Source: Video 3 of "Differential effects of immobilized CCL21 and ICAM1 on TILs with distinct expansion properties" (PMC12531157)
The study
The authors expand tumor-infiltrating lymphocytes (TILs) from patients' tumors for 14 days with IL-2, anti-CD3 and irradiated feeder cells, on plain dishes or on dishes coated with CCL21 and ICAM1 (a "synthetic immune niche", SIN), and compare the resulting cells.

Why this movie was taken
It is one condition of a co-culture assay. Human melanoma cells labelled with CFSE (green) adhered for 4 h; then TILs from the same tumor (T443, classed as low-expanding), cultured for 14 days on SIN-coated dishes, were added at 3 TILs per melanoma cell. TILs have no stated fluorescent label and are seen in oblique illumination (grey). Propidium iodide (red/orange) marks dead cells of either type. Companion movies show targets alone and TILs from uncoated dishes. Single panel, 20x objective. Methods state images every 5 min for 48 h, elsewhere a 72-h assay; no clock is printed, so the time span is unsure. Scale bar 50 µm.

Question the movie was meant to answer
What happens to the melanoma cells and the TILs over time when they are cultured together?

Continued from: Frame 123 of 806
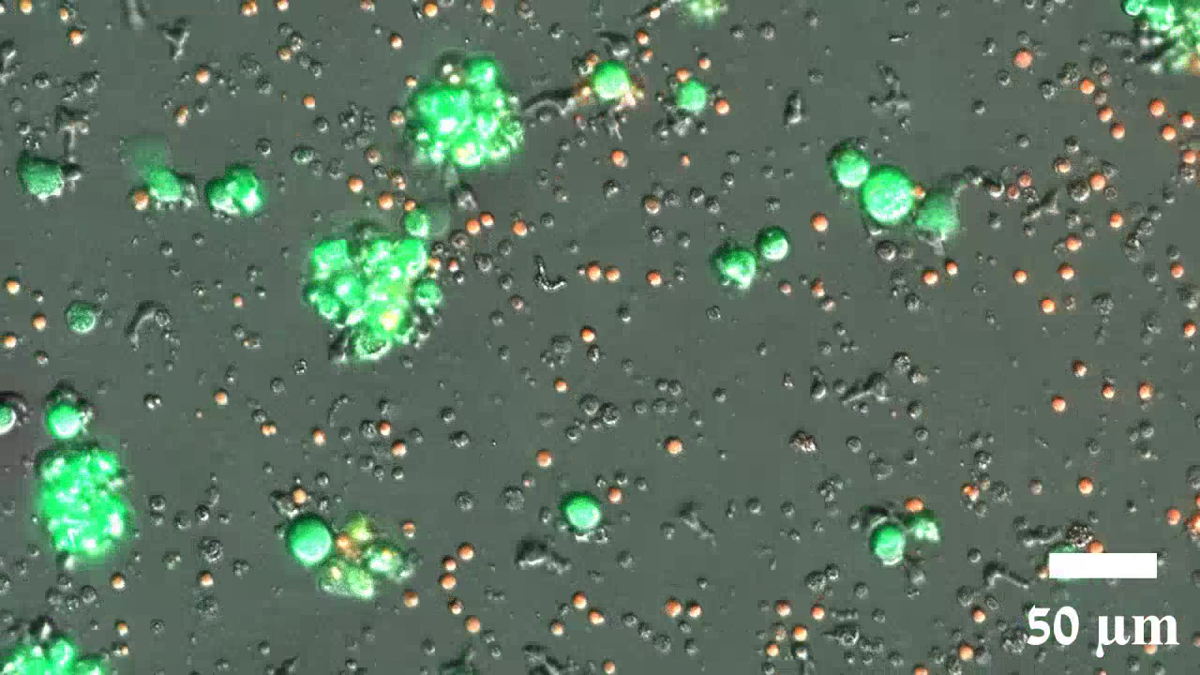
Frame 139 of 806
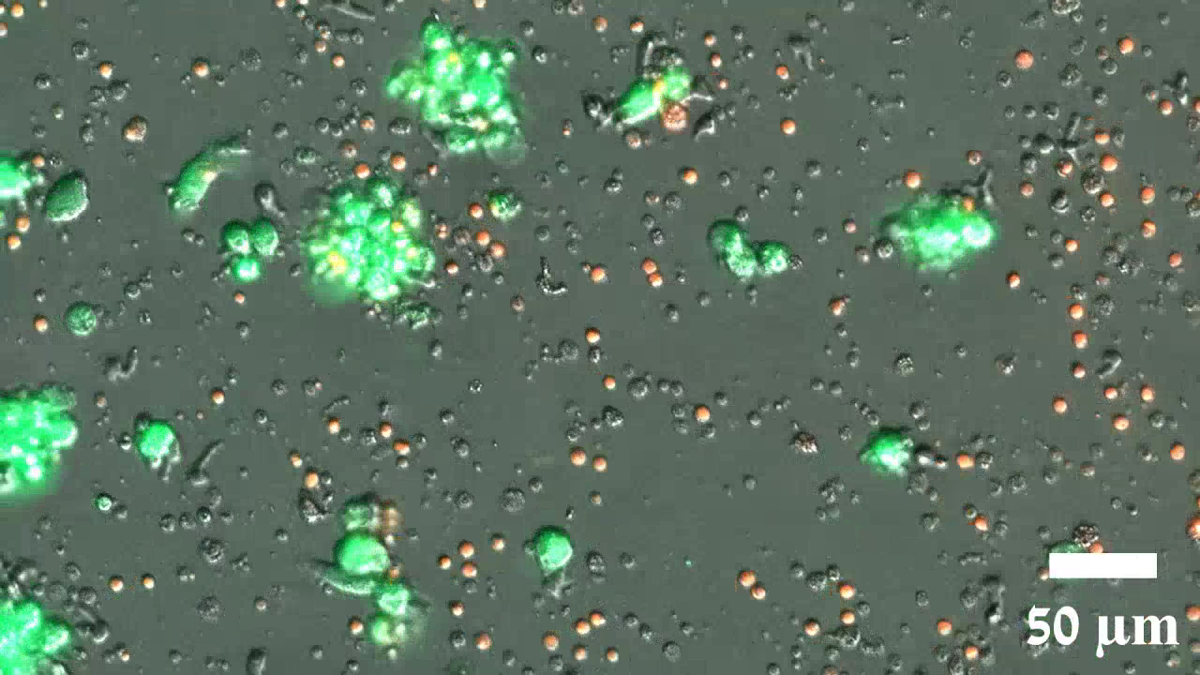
The TILs keep hold of individual melanoma cells for over an hour without visibly breaching them. The round cell beside the far-left aggregate leaves it by frame 128 with dark, probable TILs attached. They change position but remain through frame 139, while the target retains CFSE and excludes propidium iodide. This shows durable adhesion, but weak, slow or resisted killing are all possible. A tiny CFSE-positive body nearby from frame 134 could be a shed melanoma fragment or a TIL that took up target material.

Low in the field, the smooth sphere also stays intact while its granular, dye-speckled neighbours are rearranged around it by frame 139, so death there remains local.

Other targets still remodel: one rounded cell at upper left stretches into a spindle by frame 139. The upper aggregate loosens into bulging cells, whereas the three-cell group at right repeatedly tightens and opens before becoming a ragged mass. Propidium iodide patches in the central aggregate persist but shift, so dead TILs and dead melanoma cells remain indistinguishable there.

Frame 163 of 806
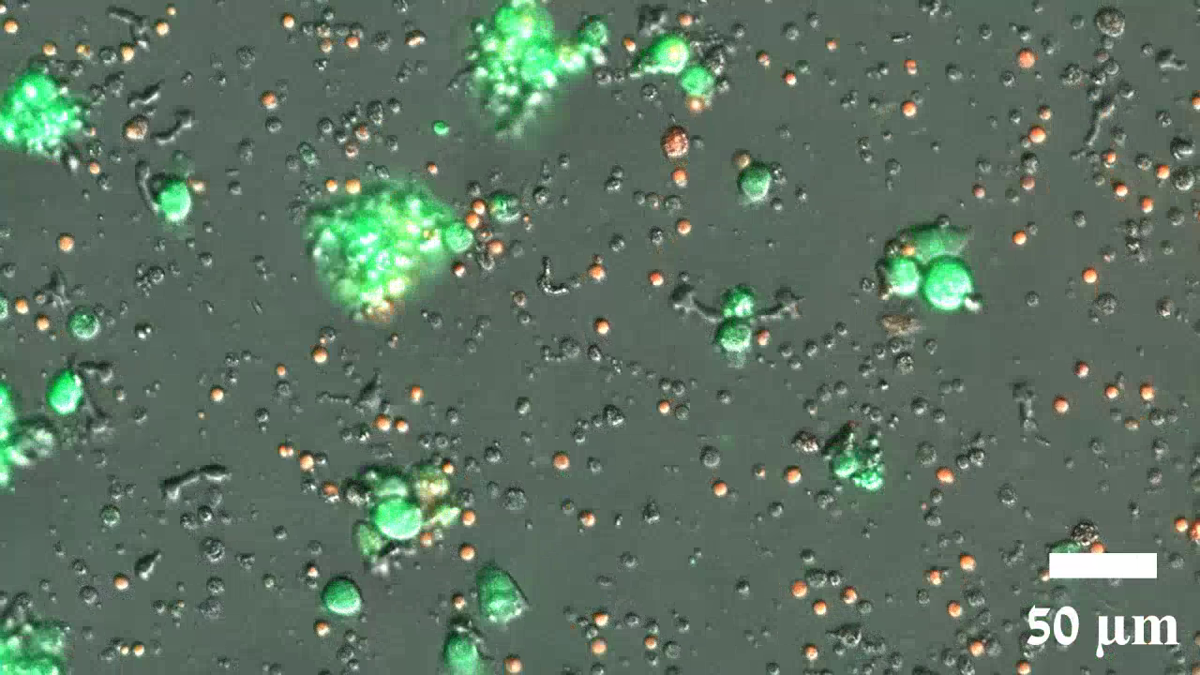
TILs stay attached to individual melanoma cells for hours, yet most of these targets keep their membranes intact. Beside the far-left aggregate, the TIL-bearing cell holds CFSE and excludes propidium iodide through frame 151, then probably merges with the aggregate; a similar round cell with trailing TILs emerges from it by frame 159. The upper-left spindle rounds by frame 143 and stays dye-free, even with a TIL along its flank at the end. In mid-field, long TILs splay from both sides of a dye-free pair.

The ragged group at right resolves into smooth round cells by frame 147, and one later spreads, so raggedness there was not death. Near the top, propidium iodide overlaps a TIL-held pair around frames 143–151, while the pair lies against a granular dead body that is left behind by frame 153. The larger cell of the pair still carries a small dye-positive spot afterwards, though it stays smooth and bright with CFSE; an attached or engulfed dead TIL explains that better than its own death.

The clearest candidate injury is above the scale bar: two neighbouring melanoma cells, with TILs pressed on them, become studded with small beads, stretch by frame 159, then bunch up. Without propidium iodide, this could be early apoptosis or blebbing, perhaps with TILs pulling.

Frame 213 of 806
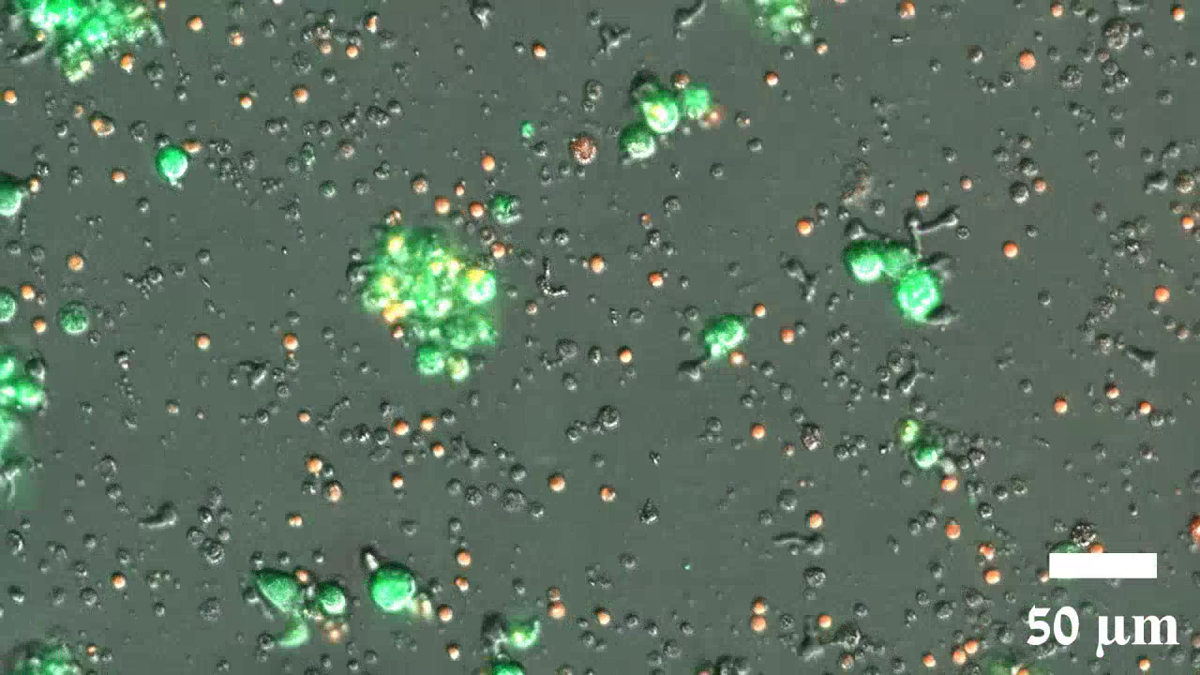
Propidium iodide spreads within the large central melanoma aggregate, but its source is still mixed. It covers about a tenth of the aggregate at the start and about an eighth by frame 213, mostly at the lower edge at first and then at several sites. Most foci are TIL-sized, so dead TILs inside probably contribute much of it. One cell at the right margin carries a dye-positive patch from about frame 193; the patch sits off centre and shifts around the cell, which stays bright with CFSE. A similar off-centre spot in the upper cluster rides on a cell that has stayed smooth for hours. Attached or engulfed corpses fit these two as well as stained melanoma nuclei do, so target death there is possible, not established.

The beaded pair above the scale bar gives the better case. Both cells stay ragged among probable TILs, one overlaps the dye from about frame 195, and by frame 213 a dye-positive body lies beside a rounded, CFSE-bearing partner that still excludes it. Injury before dye entry fits apoptosis followed by late membrane failure in one cell; TIL killing is plausible but unproven.

Elsewhere, the upper-left round cell, the TIL-bearing mid-field pair and the low smooth sphere exclude the dye. The right-hand group rearranges and ends with long TILs attached, so killing remains patchy despite sustained contact.

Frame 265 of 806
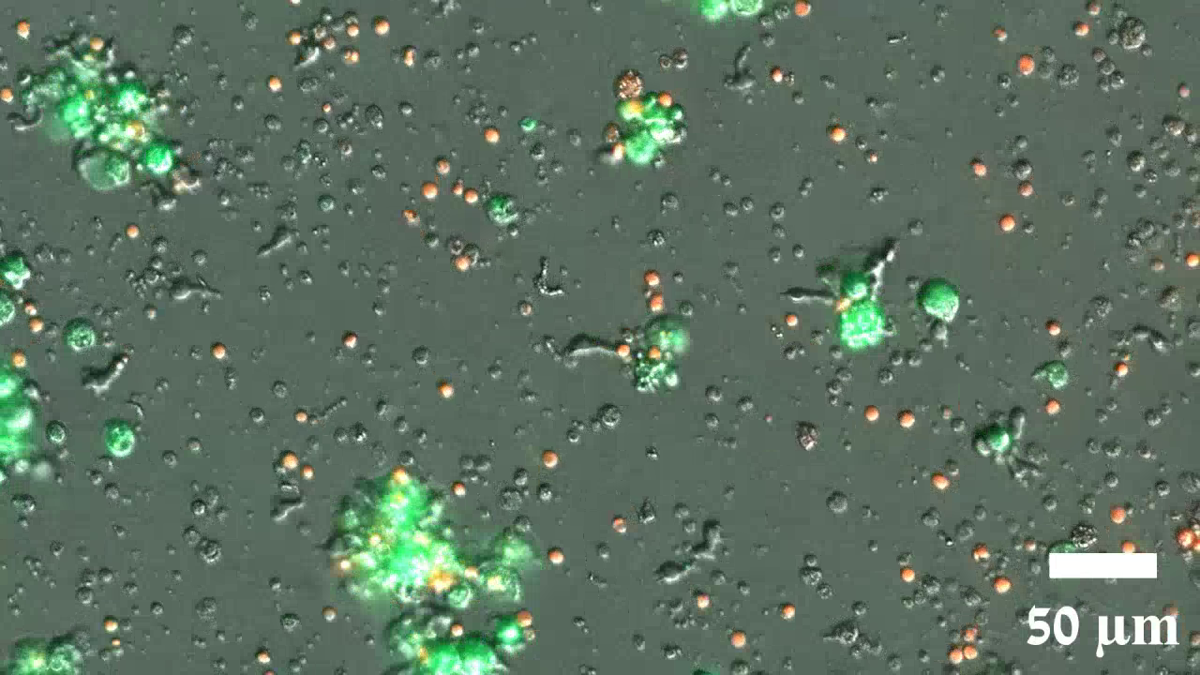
Killing, if that is what this is, reaches a target the TILs have held for hours. The TIL-bearing mid-field pair stays round through about frame 257, with a dead TIL riding on it from frame 237. One member then collapses within about 30 min and is a ragged, beaded remnant by frame 263, while its partner is dimmer but still rounded and a long TIL reaches in. The upper cluster breaks into small CFSE-bearing lobes with propidium iodide among them. At right, TILs cling to a melanoma cell that has turned knobbly while its neighbour rounds off intact, as expected if blebbing begins in the engaged cell. Apoptosis with late membrane failure fits all three, but most dye spots are still TIL-sized.

Above the scale bar, the dye-free partner of the beaded pair keeps its CFSE and rounded form while several TILs grip it and carry it along, so two cells attacked together have had different fates.

The large aggregate, still dotted with dye, travels over 100 µm, mostly between frames 248 and 256, and reaches the low group. Nearby dead cells stay put, so it is barely anchored; TIL traction or drift could move it. The low smooth sphere was intact at frame 248 and is probably now within this mass.

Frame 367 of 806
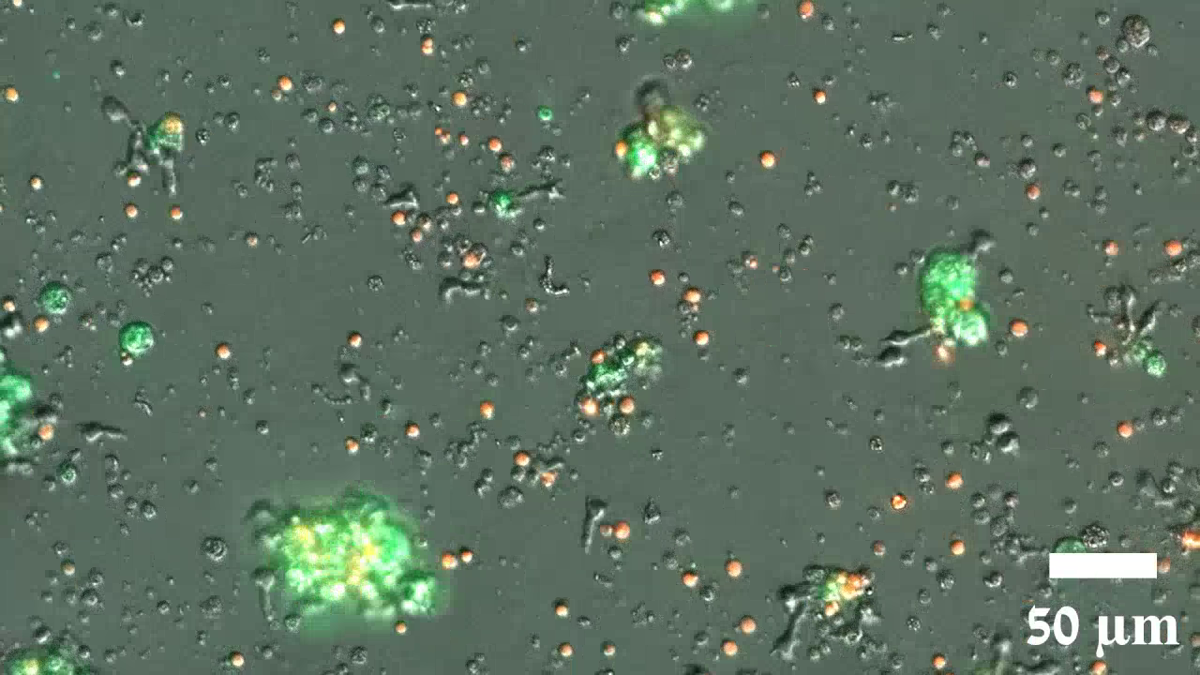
The contrast between TIL-held and untouched melanoma cells sharpens over these roughly 8.5 hours, which supports contact-dependent killing without proving it. The small round cell left of the upper cluster keeps its outline through frame 333; a long TIL reaches it by frame 350, and by frame 367 it is ragged. Two round cells at far left, with no obvious TILs attached, stay smooth and exclude propidium iodide. The right-hand cells carry several dye-positive bodies and clinging TILs for much of the interval, yet the larger cell keeps its round outline and CFSE.

Late membrane failure is also clearer. Part of the upper cluster now overlaps the dye diffusely. The mid-field pair never rounds up again, so its collapse was probably death rather than reversible blebbing.

The large aggregate fuses with the low group by frame 282 and becomes small-lobed and dye-speckled, though dead TILs within could contribute. The upper-left aggregate, crowded by TILs, stretches and then leaves over the field's edge within about 10 min around frame 346. It sheds one CFSE-bearing fragment that already has a dye-positive cap. No TIL touches that fragment until about frame 366, when several gather on it, so here the TILs visit a target that is already dead or dying.

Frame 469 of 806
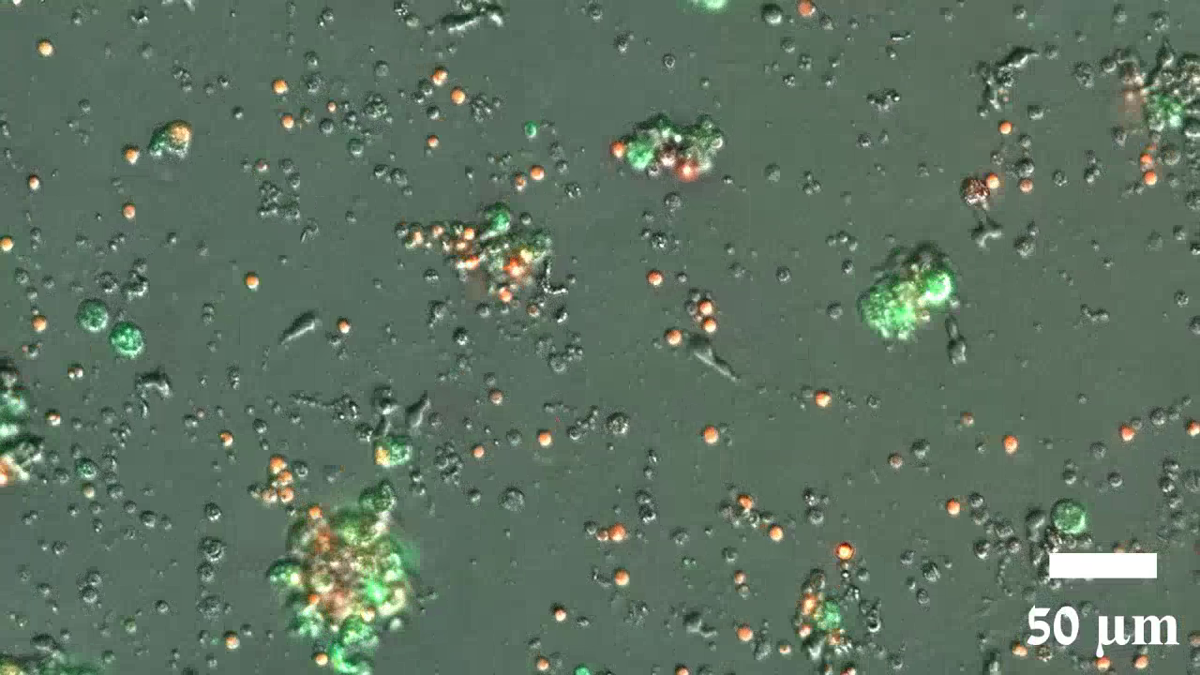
A large dye-rich region comes into view on the big melanoma aggregate. Propidium iodide covers about a fifth of it at frame 385, a third at frame 401 and nearly two fifths by frame 469, as one face with little CFSE replaces a CFSE-bright one. The face appears within about 20 min, then shifts from the top to the underside between frames 418 and 452, so the mass is probably rolling and exposing material that was already dead. Losing label while gaining dye fits failed melanoma membranes, but embedded dead TILs add much of the spotting, and a few dye-positive cells trail off it around frame 421.

At the end a CFSE-bearing, cell-sized body with an off-centre dye-positive patch emerges from the aggregate's edge, already stained, with TILs gripping it. It looks like a dead melanoma cell with a stained nucleus, though a dead TIL stuck to it is possible.

The mid-field remnant becomes linked to the nearby dead cells and is drawn into them by frame 452, perhaps by TIL traction or sticky released DNA.

At upper left, the last TILs leave the dye-capped remnant by about frame 381, and it does not change. The two far-left round cells draw together, still dye-free. The right-hand aggregate ends lobed and ragged with only small dye-positive bodies, so damage remains uneven.

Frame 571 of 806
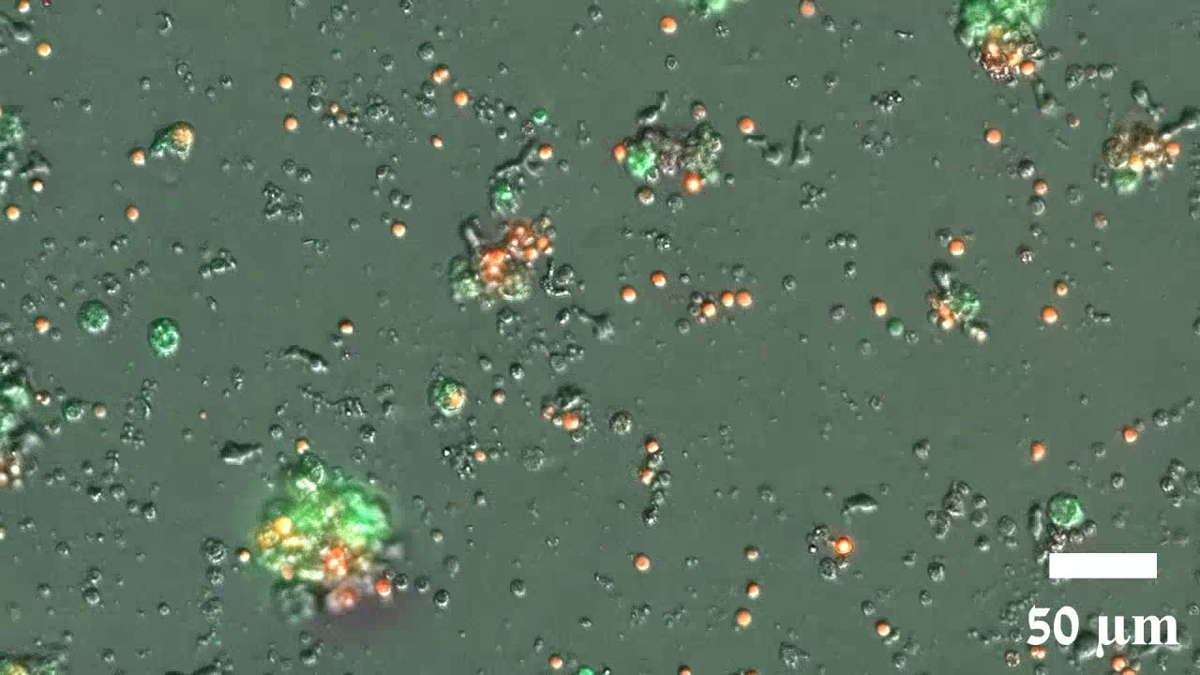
The TILs remain motile and keep gripping melanoma cells after some 40 h or more, if images are 5 min apart, though visibly crawling TILs are down to about half their early number. They tow the newly emerged, dye-patched melanoma cell around for over an hour, then leave it by about frame 487, after which it stays put with its stain unchanged. The right-hand aggregate, which had carried only a few propidium iodide-positive bodies, gains more of them and clinging TILs by frame 503, then travels to the field's top edge. The TIL-held remnant above the scale bar also moves over 100 µm by frame 537, leaving a dead cell in place, which favours TIL traction over bulk drift.

The upper cluster keeps CFSE in only one lobe, leaving granular, largely unlabelled material. Leakage from dead melanoma cells could explain that, as could TILs collecting there; fading alone is not death, since an intact far-left cell has also lost about half its CFSE since about frame 163.

The large aggregate takes in a string of small dead cells by about frame 520 and compacts, with CFSE-bright cells on one side and dye-rich ones on the other, so some of its dye comes from incorporated corpses.

The two far-left round cells drift apart, dye-free and without obvious TILs. They neither spread nor divide, so an intact membrane here does not mean full health.

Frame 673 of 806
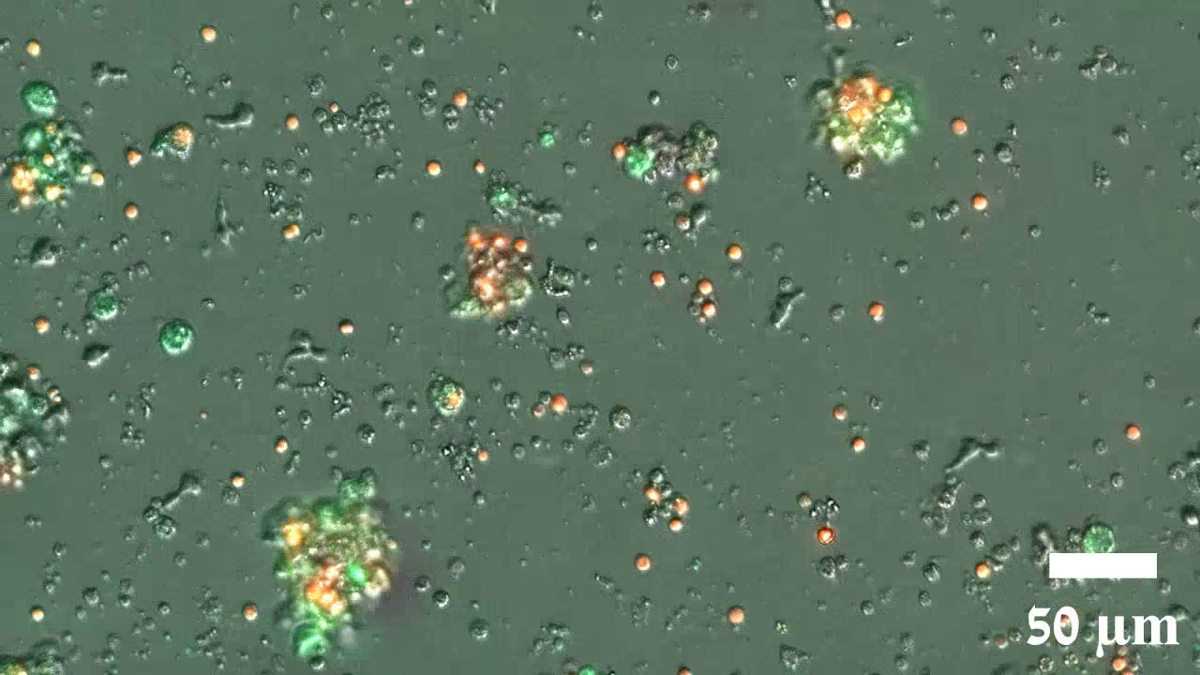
The TILs and melanoma cells now consolidate into mobile aggregates of living and dead material. The right-hand aggregate returns from the top edge, apparently absorbs the dye-rich cluster beside it by frame 588, and carries long TILs on its flanks at frame 605. It then moves about 75 µm toward the upper cluster by frame 622, when the small TIL-held remnant is no longer separate and was probably swept in. A nearby dead cell stays in place, so TIL traction is more likely than bulk drift. The fused mass rounds up with CFSE and propidium iodide intermixed; incorporated corpses may account for much of that dye.

At far left, a TIL touches one of the two round cells around frames 653–657 and then leaves; the cell stays granular, round and dye-free, like its partner. The round melanoma cell by the scale bar also stays intact despite adjacent TILs. Brief or loose contact is therefore not sufficient for visible injury in these cells.

The large aggregate loosens into lobes, with dye now covering nearly half of it. The upper cluster, the dye-capped remnant and the lone dye-patched cell barely change, as expected of largely dead material.

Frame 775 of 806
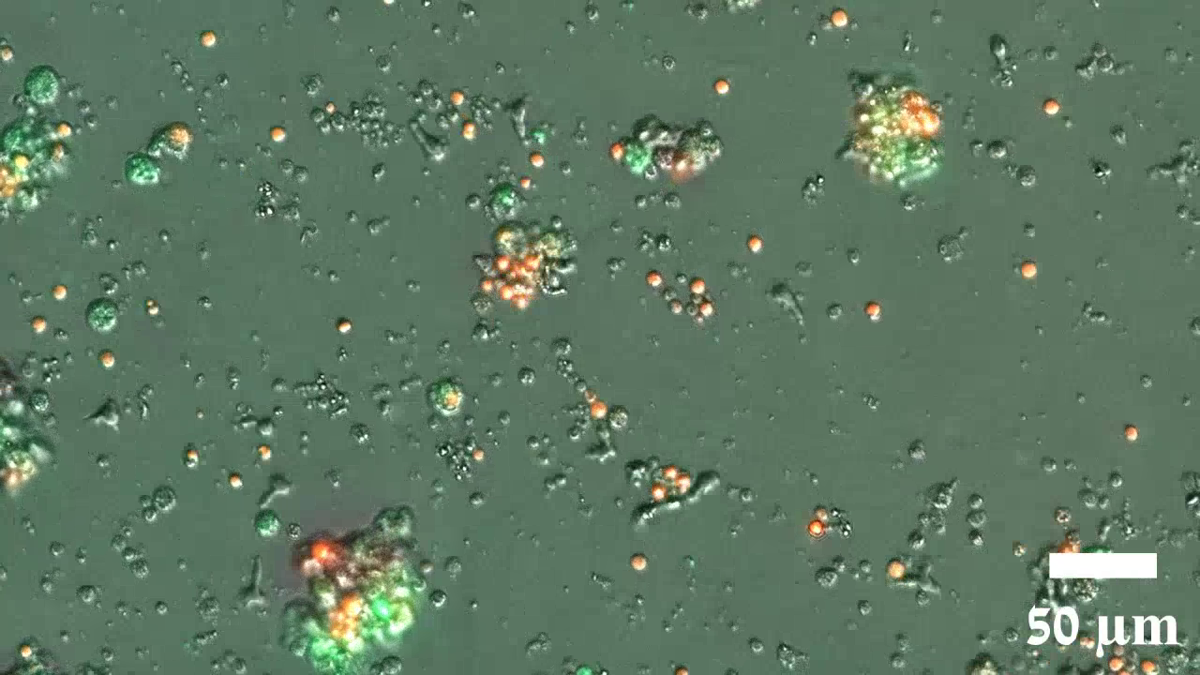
The surviving TILs still crawl and still move cells, although visibly crawling ones have fallen to about a third of their early number. The clearest traction is in mid-field: a dead cell immobile through frame 724 shifts about 30 µm by frame 758 with a long TIL attached, while its neighbours stay put. TILs also move a living target. One of the two far-left round cells, still CFSE-bearing and dye-free, travels about 80 µm to the dye-capped remnant between frames 713 and 749, mostly after frame 733, with TILs at its edge in many images; its partner does not move. Bulk drift cannot explain either, so TILs can gather both corpses and intact melanoma cells.

The large aggregate changes early, then stabilises. By frame 690 it shows a CFSE-poor, propidium iodide-rich face opposite a CFSE-bright one, and this division lasts about 7 h. Dead and label-retaining regions therefore remain segregated; rolling could have exposed them.

By the scale bar, TILs and dye-positive bodies crowd the round melanoma cell and shift it, but it is still CFSE-bearing and dye-free at frame 725. It then slips behind the bar and is mostly hidden, so its fate cannot be read.

